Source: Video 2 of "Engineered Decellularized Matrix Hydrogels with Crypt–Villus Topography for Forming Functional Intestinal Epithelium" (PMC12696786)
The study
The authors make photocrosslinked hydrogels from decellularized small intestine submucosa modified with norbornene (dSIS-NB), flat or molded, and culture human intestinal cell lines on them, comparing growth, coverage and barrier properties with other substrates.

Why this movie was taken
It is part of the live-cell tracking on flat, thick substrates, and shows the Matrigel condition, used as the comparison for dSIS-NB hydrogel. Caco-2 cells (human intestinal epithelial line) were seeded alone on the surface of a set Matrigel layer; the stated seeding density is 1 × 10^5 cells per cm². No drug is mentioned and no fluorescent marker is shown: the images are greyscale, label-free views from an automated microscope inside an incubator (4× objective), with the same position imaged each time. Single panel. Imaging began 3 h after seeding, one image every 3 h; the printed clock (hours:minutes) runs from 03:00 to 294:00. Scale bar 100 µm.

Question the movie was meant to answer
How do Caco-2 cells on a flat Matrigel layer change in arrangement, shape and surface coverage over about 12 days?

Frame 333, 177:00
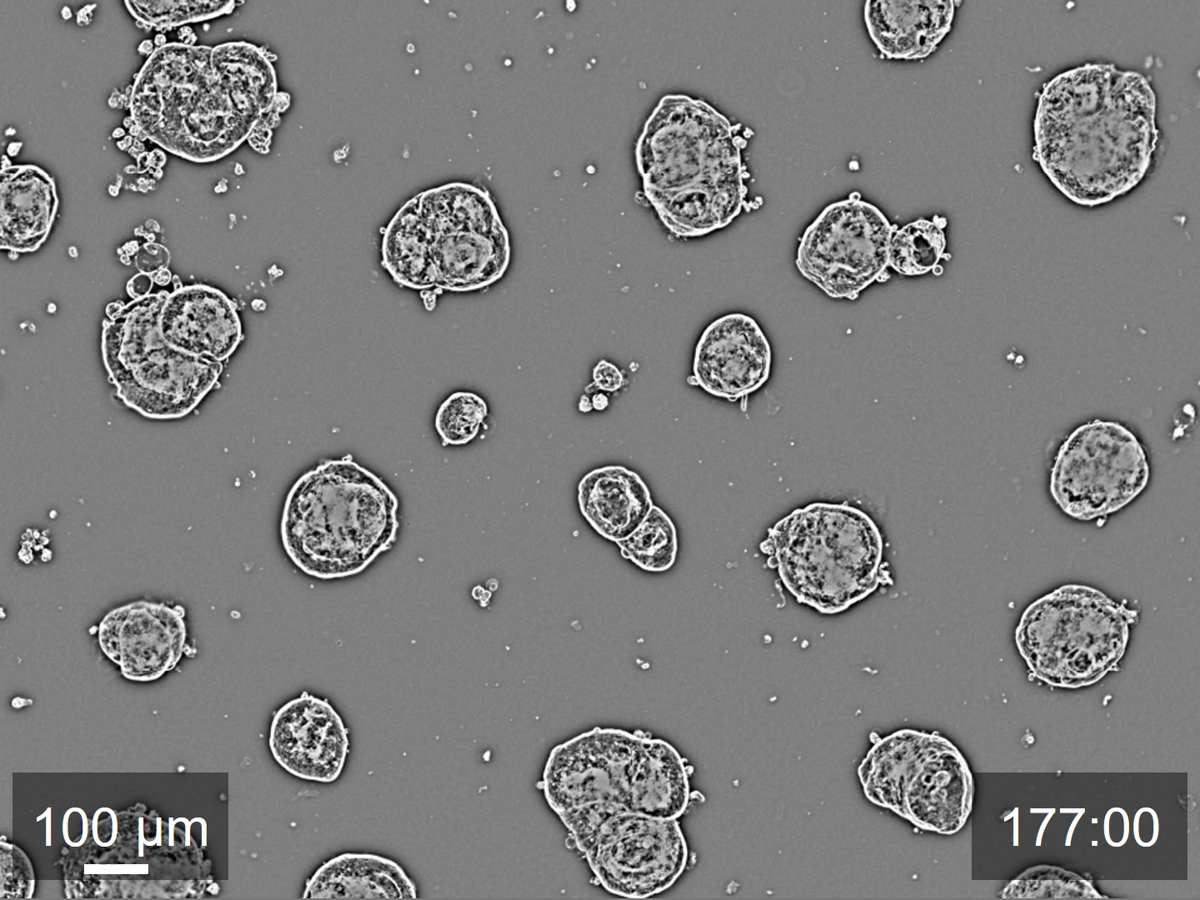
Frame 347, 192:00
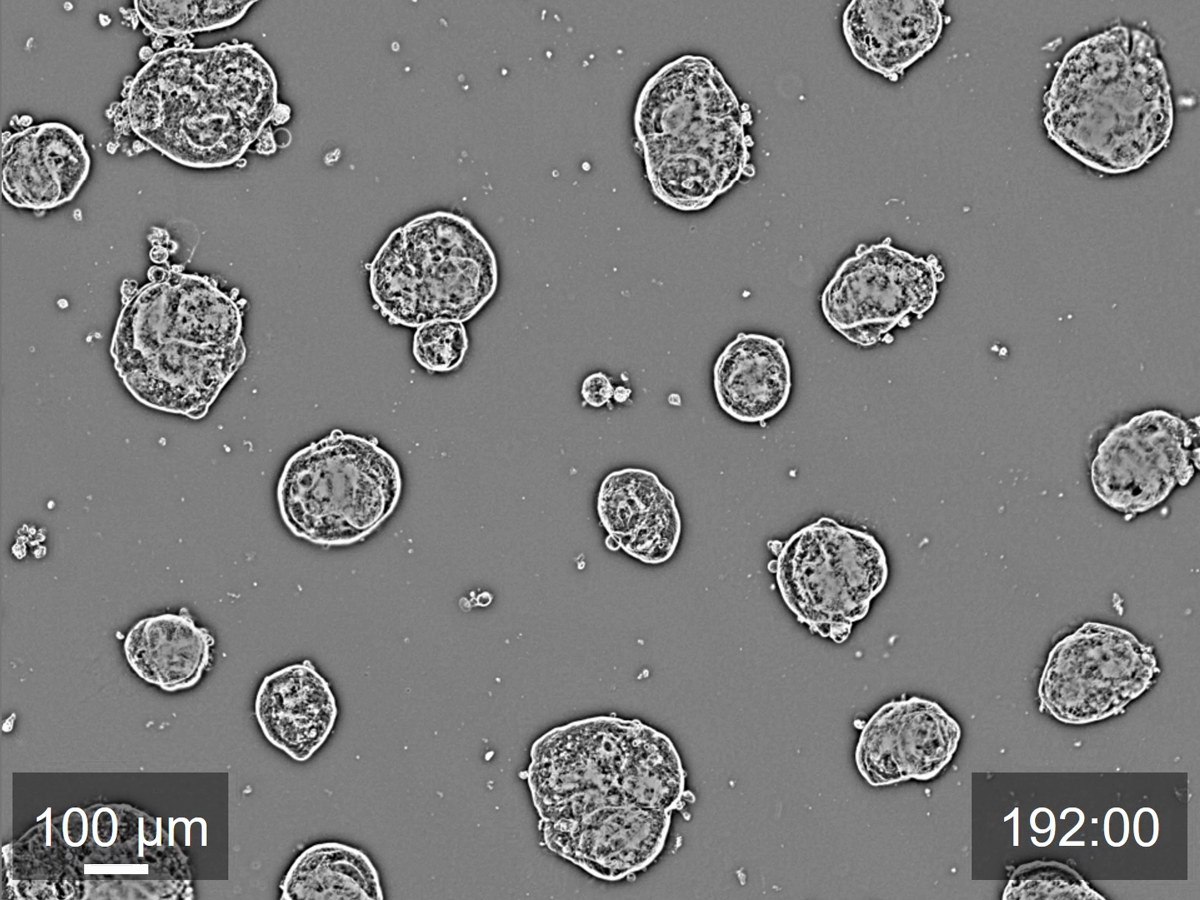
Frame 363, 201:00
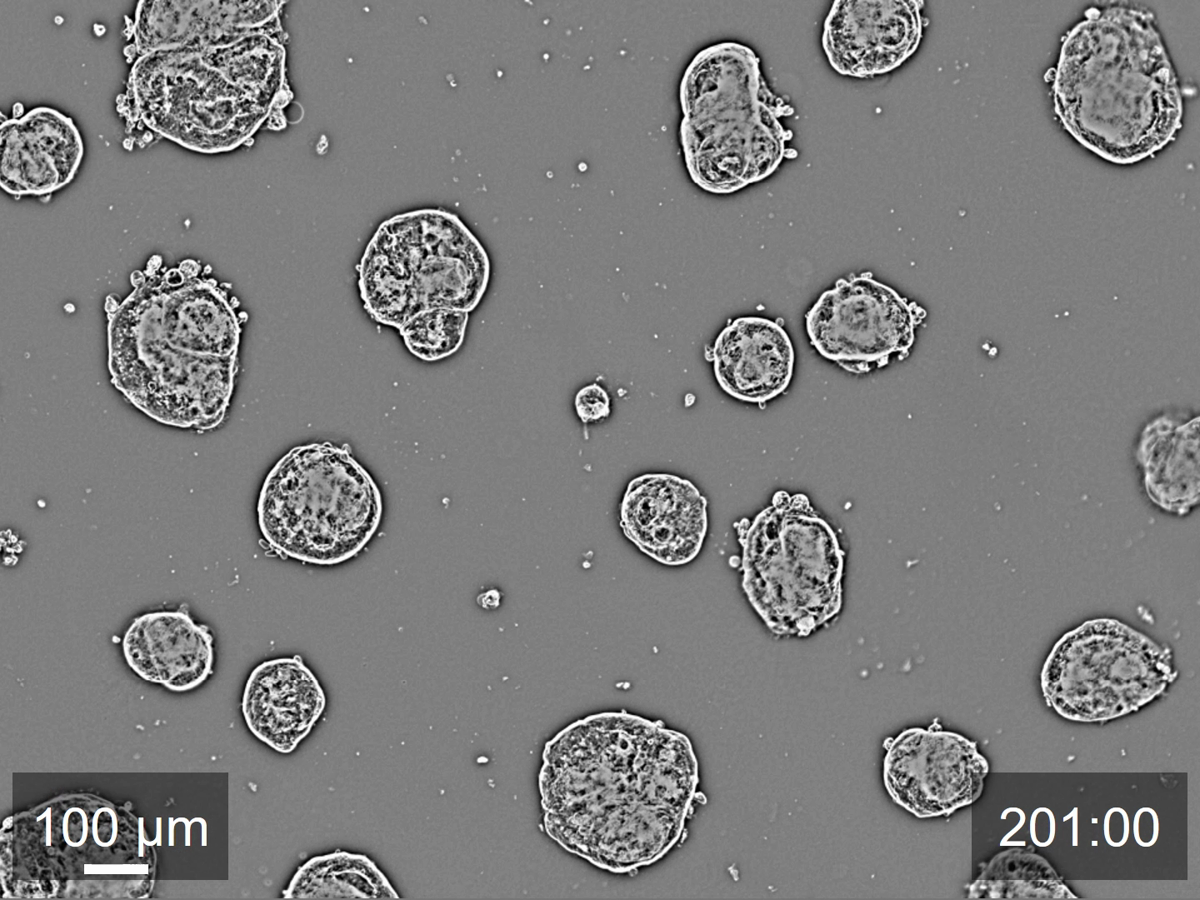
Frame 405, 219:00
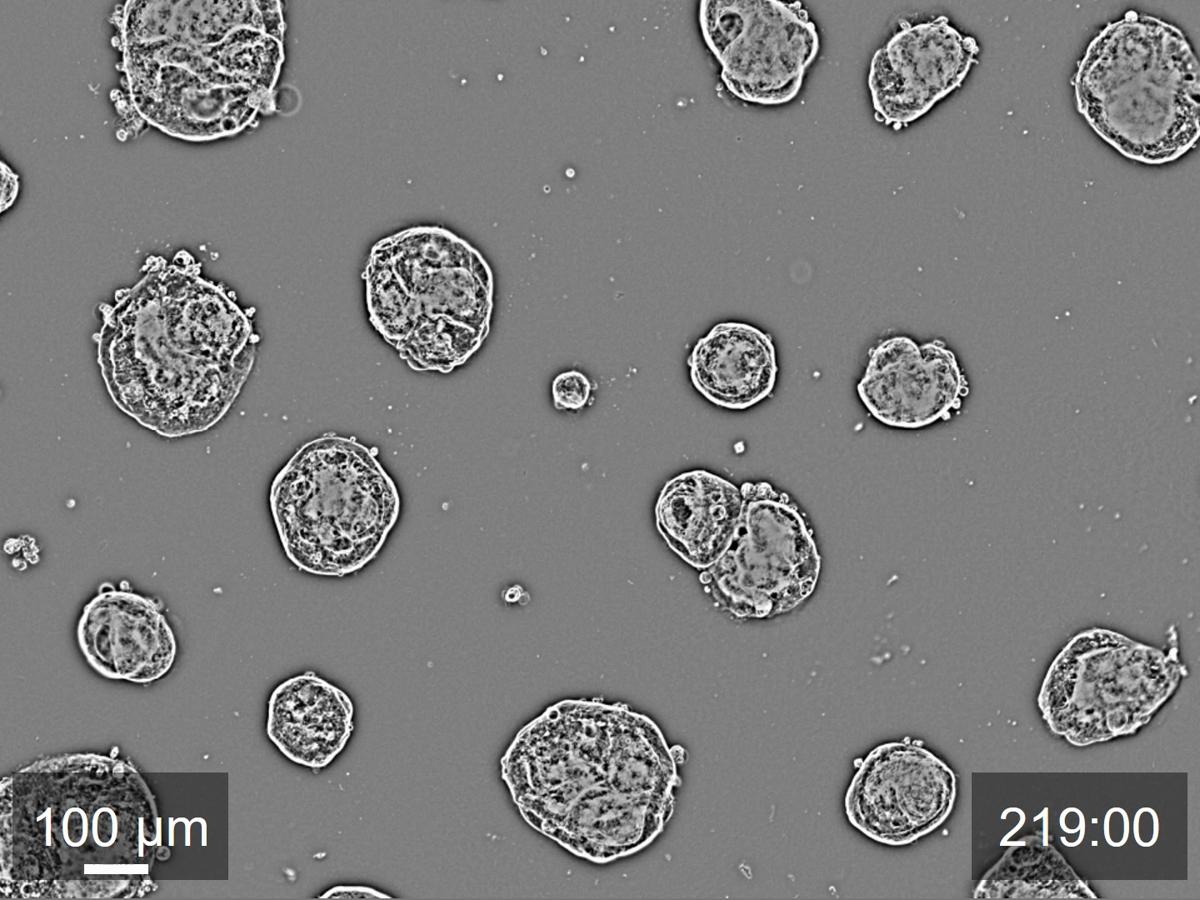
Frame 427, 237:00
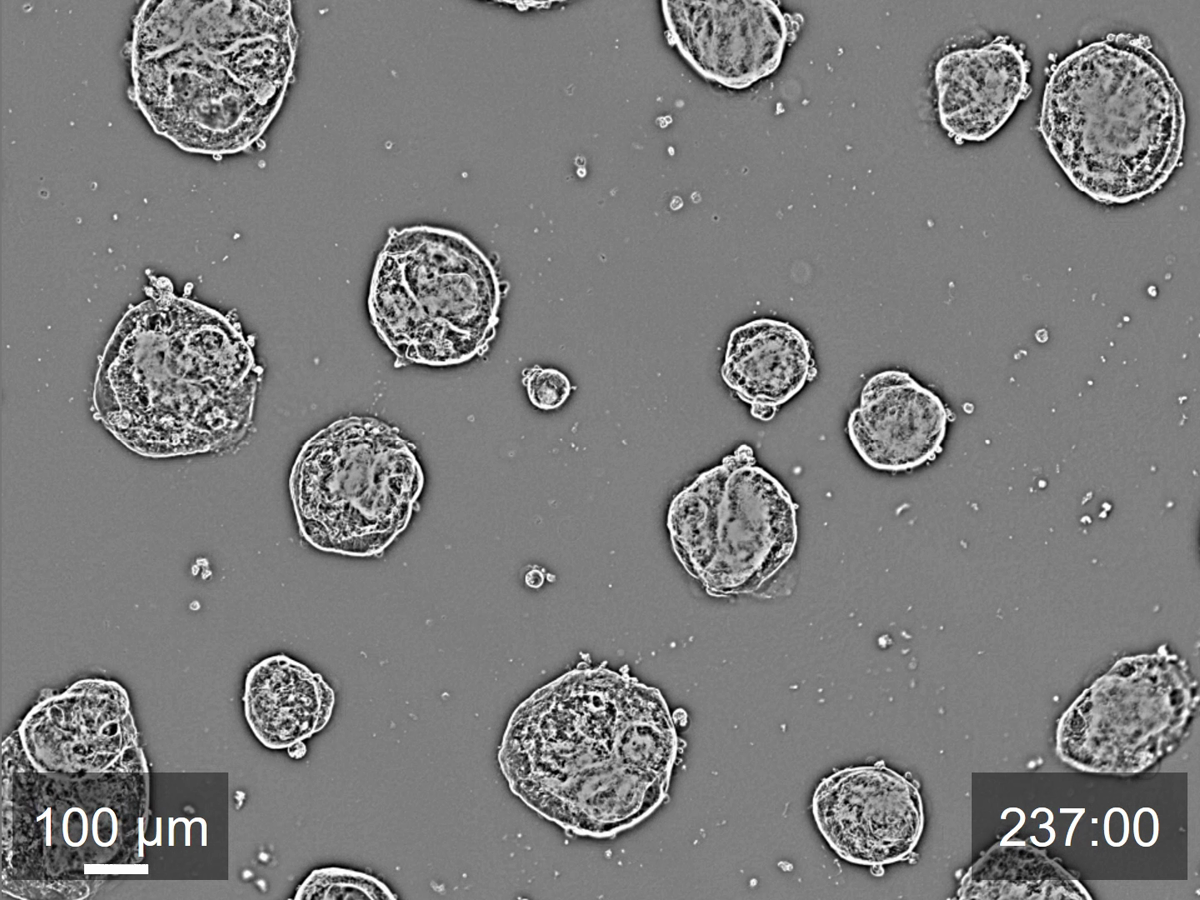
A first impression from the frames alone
Labyrinth-like curved ridges multiply inside colonies while the footprint is nearly fixed. Seen: early colonies have a speckled interior. From about 177-192 h many large ones show winding bright curves, most strikingly the upper-left mass, and several retain them at 294 h. Earlier notes put coverage at about 17% at 108 h and 20% at 294 h, so area hardly rises. Established: an epithelium growing faster than its boundary can expand may buckle. The study's companion 3D view shows a cell wall curled around an open cleft. Inference: slow growth held in by edge tension may go into folds instead of spreading. Repeated fusions also add old seams, so the curves may have two origins.

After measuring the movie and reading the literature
Some merged gut-cell clusters keep inner boundaries
On soft Matrigel, clusters of gut cells merge, and in 4 of 11 mergers checked by eye the line between them stayed visible for over a day (4 lost it, 3 were unclear); inner lines never increased in a cluster whose outline stayed the same size, so folding forced by a fixed edge is not supported.

Caco-2 cells on soft Matrigel gather into round colonies that meet and merge, and large late colonies carry winding bright curves. The first reader proposed that growth held in by a tense edge goes into folds.

Two tests would be needed. Height maps or blocked division cannot be done on this movie. A seam test could: I measured whether ridges lie on recorded contact lines. It found no excess, but it also missed seams plain to the eye, so it supports neither side.

The curves are real and many persist. Over the field, long-ridge density rises gradually from 17 to 26 per 1000 pixels between 135 and 291 h, with no onset at 177-192 h; it was already 21 at 69 h and total ridge density falls slightly. Inside single colonies the rise is uncommon: 2 of 7 usable windows without a large fusion.

The fixed footprint holds for field coverage, about 0.27 from 63 h on. In single colonies, 4 of 7 windows grew by 24-37% and 3 were near fixed. Ridges rose clearly in 0 of the 3 near-fixed windows, and both rises came with a growing footprint. That is the main evidence against buckling at a fixed edge, in few colonies, so a weaker form survives. Flat field coverage may reflect area lost in fusion, slow late growth and colonies leaving the frame.

Some curves start as contacts. Of 11 fusions judged by eye and unblinded, the line stayed more than 30 h in 4, was lost within about 30 h in 4, and was unclear in 3. The clearest kept lines are upper right, from 246-249 h, and upper left, where a mass from outside the frame joins at 195-204 h. The lost ones are all earlier, the kept ones all later; I noticed this afterwards, and later colonies are also larger. Other curves, as in the left-middle colony, increase without a recent large fusion and may be lumens or outlines of thick tissue. What the lines are physically is untested.

The flat dSIS-NB sheet shows few long ridges (1.8-7.1). The paper pictures cleft, thick clusters at day 21, and passages read do not mention curves or fusion; Figures S3 and S6 could not be displayed. The nearest opened work is intestinal organoid fusion in Matrigel. This is at most a new case of a known kind, from one field. Two-colour confocal time-lapse would separate seams from folds.

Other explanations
1. Growth against a tensed fixed edge causes buckling (first reader): about 10%. Required test, height maps and division or tension blocking, cannot be run here. For: ridges rise in 2 of 7 windows without a large fusion, the paper reports thick clusters and shows a cleft one. Against: both rises came with footprints growing 24-33%; in 3 of 3 near-fixed windows ridges did not clearly rise. Flat field coverage has other contributors: fused pairs ended at median 0.94, 0.89, 0.85 of summed parent area (25, 14 and 7 fusions, wide scatter; predicted about 0.80-0.82 for volume-conserving merging, so that model does not fit well), slow late growth (median 0.01-0.06 per day), and colonies crossing the border. Slow growth late is also what the buckling idea expects, so a weak form is not excluded. 2. Lumens, inner outlines or thickening seen in projection, as the main cause: about 25%. For: ring-like inner contours and a pale outer zone by eye in left-middle and upper right, hollow-looking sections in Fig. 1h, 4 of 11 seams lost. Against: 4 of 11 lines trace back to contacts; radial texture profiles show no clean step. 3. Focus, contrast or display artefact: about 5%. Against: same curves over many images, no jump at gaps; rim brightness is near saturation (246-251), so that check is weak.

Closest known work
Nearest opened: PMC6514079 (passages), chicken intestinal organoids in Matrigel migrate and fuse, a ROCK inhibitor prevents fusion, and fusion shapes morphology. Same: gut epithelium, Matrigel, time-lapse fusion. Left as new: visible internal lines followed after fusion, kept in 4 of 11 and lost in 4 of 11, in a Caco-2 surface culture. PMC8358442 (passages): early solid ovarian spheroids coalesce and mature lumen-bearing ones do not; this resembles the lost-early, kept-late pattern but in suspension and other cells. PMC4149355 (passages): MDCK sheets fold from the edge under a collagen overlay and a model requires a soft substrate; different trigger. PMC7387529 (passages): spheroid fusion departs from the liquid-drop model; free spheroids. PMC8514103 (passages): RAS-driven peripheral tension makes confined sheets 3D; oncogene and micropattern. PMC12238380 (not opened, abstract): lumen nucleation and fusion in organoids.

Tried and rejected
Automatic seam test: null, and failed its visible positive case. Very-long-ridge filter with phase-randomised null: mostly marked rims, null too harsh. Radial texture profiles for an outer skirt: no clean step. Focus or gap step: none seen. Volume-conserving merging: observed ratios exceed prediction, only a partial account. My earlier statement that colonies with curves usually keep widening is narrowed to 4 of 7 windows, and two windows with falling ridge density left out before (upper right 240-294 h, mid right 183-237 h) are now reported. Two windows were mislabelled in the printout: below centre was followed from 177 h and upper right from 153 h.

